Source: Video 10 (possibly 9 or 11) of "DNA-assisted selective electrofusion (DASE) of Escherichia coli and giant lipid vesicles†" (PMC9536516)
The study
The authors make giant spheroplasts from Escherichia coli HST08 (cell wall removed, then grown in penicillin G) and mix them with synthetic giant lipid vesicles made of DOPC. They test whether membrane-anchored DNA constructs can choose which objects are brought together before an electric pulse intended to merge them.

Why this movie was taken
It is an example of the Zipper condition. Spheroplasts and vesicles carry complementary cholesterol-anchored DNA Zippers and were mixed for 2 h beforehand; no AC field is used. One DC pulse (50 µs, 600 V/mm) is applied, in the paper's matching figure at about clock time 0. Red: FM4-64, spheroplast cytoplasmic membrane. Blue: SYTO41, spheroplast nucleoid. Green: TopFluor cholesterol, vesicle membrane. Single panel, spinning-disk confocal, probably 100x objective; 19 frames about 0.34 s apart, clock 0.00 to 6.12 s. Scale bar 5 µm.

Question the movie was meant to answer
What happens to the membranes and the nucleoid stain of neighbouring spheroplasts and vesicles around and after the pulse?

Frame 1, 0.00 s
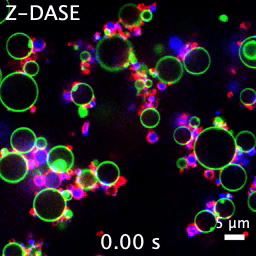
Spheroplasts and DOPC vesicles are docked in mixed clusters, their membranes in contact but mostly still separate. The spheroplasts are *E. coli* without a complete cell wall; penicillin G blocks peptidoglycan crosslinking, so they enlarge as rounded cells instead of dividing as rods. FM4-64 marks their cytoplasmic membrane and SYTO41 their DNA. The vesicles are protein-free bilayers marked by TopFluor cholesterol. Complementary DNA Zippers, anchored in each membrane by cholesterol, should hybridise and draw the two bilayers close together, but adhesion alone need not fuse them.

The pulse tests that last step. It should charge the membranes until they porate, most readily in large vesicles because induced voltage scales with radius; pores opening across a tight contact can join the bilayers and connect the lumens.

Here, spheroplasts a few micrometres wide sit against vesicles and in the gaps between them, as Zipper binding predicts, although this frame alone cannot exclude nonspecific clumping. Vesicles are round and continuous, and most lumens contain little SYTO41, so the DNA remains largely inside the bacteria. One vesicle in the lower-left cluster already carries FM4-64 signal, perhaps from earlier lipid mixing, dye transfer or overlapping spheroplasts. A nearby rod-shaped cell, probably unconverted, remains unattached.

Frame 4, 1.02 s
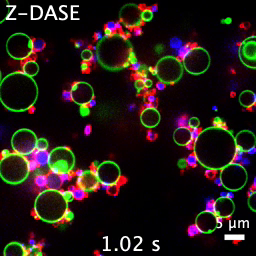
The docked membranes stay adhered but separate, with no fusion visible in this first second. Vesicles remain round and keep their sizes, none bursts or visibly shrinks, and FM4-64 does not spread from the bacteria into new vesicle rims. The vesicle already carrying FM4-64 keeps its neighbours and looks the same, so its mixed signal is not a new event.

In the lower-left cluster, vesicles and spheroplasts shift together by a few tenths of a micrometre, while the unattached rod-shaped cell tumbles and appears shorter as it tilts. This shared motion fits mechanical linkage, consistent with Zipper binding.

The spheroplast below the central vesicle shows less SYTO41, but no neighbour gains it, so rotation or drift out of focus is likelier than DNA transfer. Faint SYTO41 haze also drops across the whole field in a single step after the first frame, while FM4-64 rises, so it is a display change and not dye loss. Either the pulse has not yet acted, or any pores resealed within their own membranes without joining partners.

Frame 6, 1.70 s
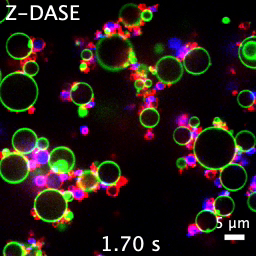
The docked assemblies remain adhered but unfused. Vesicles keep their rims and sizes, the FM4-64-bearing vesicle is unchanged, and no vesicle lumen clearly gains SYTO41. If the pulse came near clock zero, no delayed fusion has followed so far.

What changes is mobility within the clusters. The spheroplast below the central vesicle swings by about 0.5 µm, sideways and toward the vesicle, while the vesicle moves no more than 0.1 µm, yet they stay together. This suggests a flexible attachment; cholesterol-anchored Zippers can probably slide in a fluid bilayer, letting the contact pivot. Beside the largest vesicle, a small vesicle turns from a filled disc into a ring as FM4-64-labelled material next to it sharpens, so both have probably shifted through the focal plane together.

In the unattached rod-shaped cell, SYTO41 and FM4-64 now appear side by side. The cell is tumbling, so movement between channel exposures is likelier than the nucleoid leaving.

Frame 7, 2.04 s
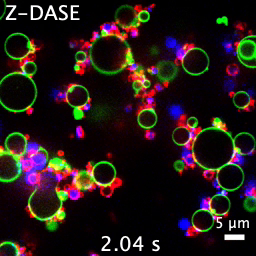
Membrane adhesion has now become fusion: in the lower-left cluster, the spheroplast above the large vesicle has opened into it. The TopFluor-marked bilayer between them is gone, leaving a peanut-shaped body with a neck about 5 µm wide. The missing septum argues for a full fusion pore, not hemifusion. SYTO41 remains mostly on the bacterial side and TopFluor on the vesicle side, probably because contents and lipids mix more slowly than membrane tension widens the neck.

The neighbouring vesicle with bright inner material has lost its round outline: part of its rim now arches over a SYTO41-rich spheroplast, and TopFluor-bright clumps lie alongside, fitting rupture. In the upper cluster, a 6.3 µm vesicle contracts to a blurred ring about 4 µm wide while the vesicle beside it stays sharp, so this is its own rupture, fusion or displacement, not a field-wide focus change.

Elsewhere, SYTO41 patches sit displaced from collapsed FM4-64 membrane, suggesting lysis and DNA release. Many docked vesicles stay intact, but clusters jerk the same way by about 0.3–1 µm in this one interval. That shared kick and the scattered ruptures put the pulse between 1.70 and 2.04 s. On the same clock, a companion L-DASE movie gains one-sided YOYO-1 staining of vesicle rims in this interval, as field-driven poration would produce. The earlier stillness was therefore probably pre-pulse, not resealed pores.

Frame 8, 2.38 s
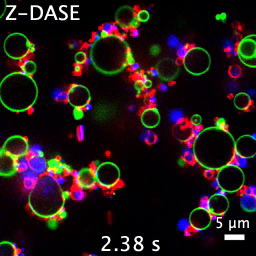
The fused spheroplast and vesicle are now relaxing into one compartment. Membrane tension has probably pulled the neck open: the peanut has become an egg about 10 µm long and 8.5 µm wide, within one 0.34 s frame. SYTO41 now forms a diffuse haze that reaches past the former neck through the bacterial half of the lumen, while the vesicle end stays dark. DNA or unbound dye is therefore entering the shared space, but contents are far from mixed. The membrane also remains polarised, with FM4-64 at the narrow end and TopFluor fading toward it, so lipid mixing is incomplete.

The neighbouring SYTO41-filled body has an FM4-64 rim with only faint TopFluor and is about 4 µm wide, barely larger than the spheroplast there before. It is too small in this plane to hold the whole lost vesicle, so vesicle rupture, perhaps with a fragment joining the spheroplast, is likelier than their full fusion.

Beside the largest right-hand vesicle, a small vesicle's rim now carries mainly FM4-64, with TopFluor left only as an arc on one side and membrane fragments nearby, suggesting fusion with a spheroplast or ghost. At the far right, another vesicle's lumen gains SYTO41 inside a partial TopFluor rim, probably from its adjacent spheroplast, though a focus shift may contribute. The upper-cluster vesicle is now a dim, one-sided ring, which may mean lipid dilution or displacement. Most docked vesicles remain unfused, so contact alone does not guarantee merging.

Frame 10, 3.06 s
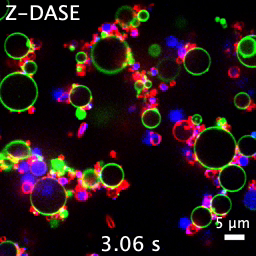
The fused spheroplast and vesicle have nearly completed their shape relaxation and are now a hybrid compartment sharing one membrane. Tension takes most of the egg shape out by 2.72 s, and the body is almost spherical, about 9 µm across, by 3.06 s. Lipid mixing lags: TopFluor at the former bacterial end is still only about a third as bright as at the vesicle end, though it is creeping up the flanks. That fits lateral diffusion, which probably needs seconds to cross this distance.

Within the SYTO41 haze a patch about 3 µm wide now stands out and brightens, nearer the centre. It is probably a loose nucleoid coming into focus or gathering after the flow of fusion, while the haze could be dispersed DNA, unbound dye or out-of-focus signal.

At the cluster's edge, one vesicle's visible section shrinks from about 6 to 4 µm by 2.72 s and then gives way to clumps carrying both TopFluor and FM4-64, while its partner flattens into an oval. Rupture or leakage could explain both, though movement out of the focal plane remains possible.

Beside the largest right-hand vesicle, the small FM4-64-rich ring loses its remaining TopFluor yet is only slightly wider than the original vesicle. Mixing with one similar-sized spheroplast would not dilute TopFluor that far, so a large folded membrane may have merged, or a swollen ghost may have taken its place. The neighbouring SYTO41-filled body stays intact.

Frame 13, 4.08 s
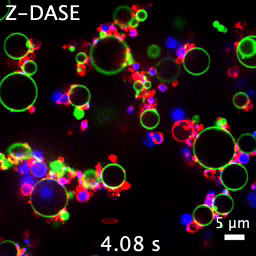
The hybrid compartment's membrane is now blending through lateral diffusion. TopFluor, still about three times brighter at the vesicle end at 3.06 s, is nearly even between the two ends by 4.08 s, so both dyes now overlap around most of the rim. FM4-64 remains stronger at the former bacterial end, where attached FM4-64-rich bodies may add to the signal. The loss of TopFluor polarity over about 2 s after the merger fits lipid diffusion of several µm²/s across a sphere 9 µm wide.

The lumen lags behind: the SYTO41 patch stays about 3 µm wide near the centre and looks brighter against its haze, perhaps because it has moved into focus. This supports a mostly intact nucleoid that moves far more slowly than the dyes, as expected for a large polymer mass. The hybrid neither shrinks nor bursts, and its section widens slightly, from 9.0 to about 9.2 µm, so large pores have probably resealed; water entry or a small height change could explain the growth.

The oval vesicle at the cluster's edge shrinks from about 6.2 by 4.2 µm to 4.9 by 3.3 µm, most of it by 3.40 s, consistent with leakage or a drift out of the focal plane. Other docked vesicles remain separate, and no new fusion is visible.

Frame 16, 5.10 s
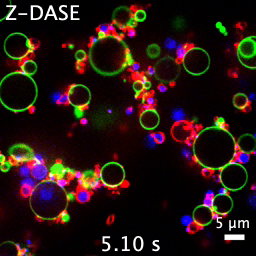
The pulse's products have settled into a nearly stable state. The hybrid compartment stays round and intact, about 9.3 µm across, and TopFluor remains even between its two ends about 3 s after the merger. FM4-64 still looks stronger toward the former bacterial end, beside attached FM4-64-rich bodies, so full mixing of that dye cannot be confirmed. The SYTO41-labelled mass moves with the compartment and keeps its width of about 3 µm, which further supports a cohesive nucleoid; the dimmer SYTO41 at 5.10 s is a field-wide display step.

Similar masses persist outside the membranes of collapsed spheroplasts, still about 3 µm across. This lasting separation favours lysis and nucleoid release over motion between channel exposures. In other work, *E. coli* chromosomes released by lysis inside microchambers detach quickly, then expand over about ten minutes into an intact, blob-like structure (PMC12618494), so little swelling is expected within seconds.

The oval vesicle has stopped shrinking, which argues against continuing leakage; resealed pores or movement through the focal plane both fit.

A free rod-shaped cell or ghost, outlined by FM4-64 with little SYTO41, turns steeply, probably by Brownian tumbling. The docked vesicles remain separate: the pulse's fusion window has apparently closed, while adhesion persists.

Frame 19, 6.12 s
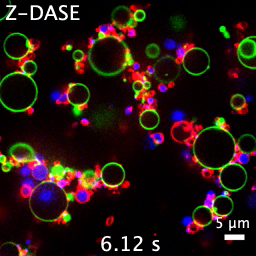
The pulse's products hold steady in this last second, with no new fusion, bursting or clear shrinkage. The hybrid compartment stays spherical with both membrane dyes around its rim, so its bilayer has remained sealed against large leaks for about 4 s. Its section continues to widen slightly, to about 9.5 µm, while neighbouring vesicles keep their sizes; slow water entry, added membrane or a small height change could each explain this. Its SYTO41 mass remains off-centre and still about 3 µm wide, so the nucleoid shows no measurable loosening in the roomier lumen.

Released nucleoids also persist beside collapsed spheroplasts, and the FM4-64-rich vesicle remains intact. The oval vesicle's section is a little larger again, arguing against continuing leakage.

Only thermal motion is obvious: a joined pair of small TopFluor-marked bodies drifts by about 1 µm, while docked clusters barely rearrange. Most contacts therefore adhered throughout without merging. This fits Zippers holding membranes close while the pulse supplies the fusion step, but this movie alone cannot show that fusion depended on Zipper pairing.

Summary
Complementary DNA Zippers should tether *E. coli* spheroplasts to DOPC vesicles, and the electric pulse should then porate the touching bilayers so they can fuse. From 0.00 to 1.70 s, docked partners shift and pivot but stay separate. By 2.04 s, many membranes change at once and clusters jerk the same way by about 0.3–1 µm, so the pulse almost certainly arrived between 1.70 and 2.04 s. Companion movies with the same clock also change in this interval, and in an L-DASE one YOYO-1 suddenly stains one side of vesicle rims, as poration would produce.

In the lower-left cluster, a spheroplast opens into a large vesicle. Membrane tension probably widens the neck: the peanut becomes an egg by 2.38 s and is nearly spherical, about 9 µm across, by 3.06 s. TopFluor spreads from the vesicle end and is even between the ends by 4.08 s, as expected for lateral diffusion; FM4-64 stays somewhat stronger at the bacterial end. SYTO41 first forms a diffuse haze in the bacterial half, then a mass about 3 µm wide stands out within it.

Other spheroplasts apparently lyse, leaving nucleoids beside collapsed membranes. A vesicle with bright inner material becomes clumps, and one at the cluster's edge is replaced in view by mixed clumps. Many docked vesicles survive unfused.

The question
The movie answers this partly. It clearly shows one spheroplast–vesicle fusion: separate bodies at 1.70 s, an open neck at 2.04 s, an egg with polarised dyes at 2.38 s, and a sealed hybrid with blended TopFluor and an enclosed nucleoid from 4.08 to 6.12 s. It also shows probable lysis, with SYTO41 masses outside FM4-64 membranes from 2.04 s onward.

Other candidate fusions are ambiguous. The SYTO41-filled body beside the hybrid is only about 4 µm wide, barely larger than the earlier spheroplast, so it is probably not a fusion with the whole neighbouring vesicle. The far-right vesicle fills with SYTO41 at 2.38 s inside a partial TopFluor rim, which fits fusion, but that rim then fades and the body dims and leaves view. An upper-cluster vesicle drops to about a third of its TopFluor rim brightness, from lipid dilution or a shift in height.

Fusion and nucleoid release also occur in the companion movies labelled NSE (presumably non-specific electrofusion), so neither needs Zippers. One Z-DASE movie cannot establish selectivity; that needs the counts across conditions.

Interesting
1. Two small right-hand vesicles gain FM4-64 differently. Beside the largest vesicle, one switches within about 0.7 s: its TopFluor almost vanishes and an FM4-64 ring about 4.9 µm wide replaces the original 4.2 µm rim. Dilution by one similar-sized spheroplast cannot remove that much TopFluor, so merger with a large folded membrane or replacement by a swollen ghost is possible. At the right edge, another gains FM4-64 gradually, mostly after 4.08 s, while its section shrinks from 3.8 to 3.2 µm; hemifusion, dye transfer through the water and movement through focus all fit. Confidence is low. A non-exchanging lipid dye plus a lumen dye would help.

2. The hybrid outgrows its visible parents. A 7.75 µm vesicle and a 4.4 µm spheroplast give 8.2 µm if volume is conserved, but 8.9 µm if membrane area is. The hybrid matches the area value at 2.72–3.06 s, suggesting that water entered through transient pores, but reaches about 9.5 µm by 6.12 s. That needs roughly 14% more area, too much for stretching alone, so it may have taken in folded or extra membrane, or its plane moved closer to the equator. Confidence is low, because these are single optical sections; fast z-stacks with an external dye would test it.

3. Released nucleoids remain about 3 µm wide for 4 s, suggesting that proteins and supercoiling hold the DNA together at first without a membrane. In other work, released *E. coli* chromosomes expand over about ten minutes into intact, protein-decorated blobs (PMC12618494), so 4 s may be too short to see much expansion. Confidence is moderate. Longer imaging with labelled HU, or nicking the DNA, would test this.

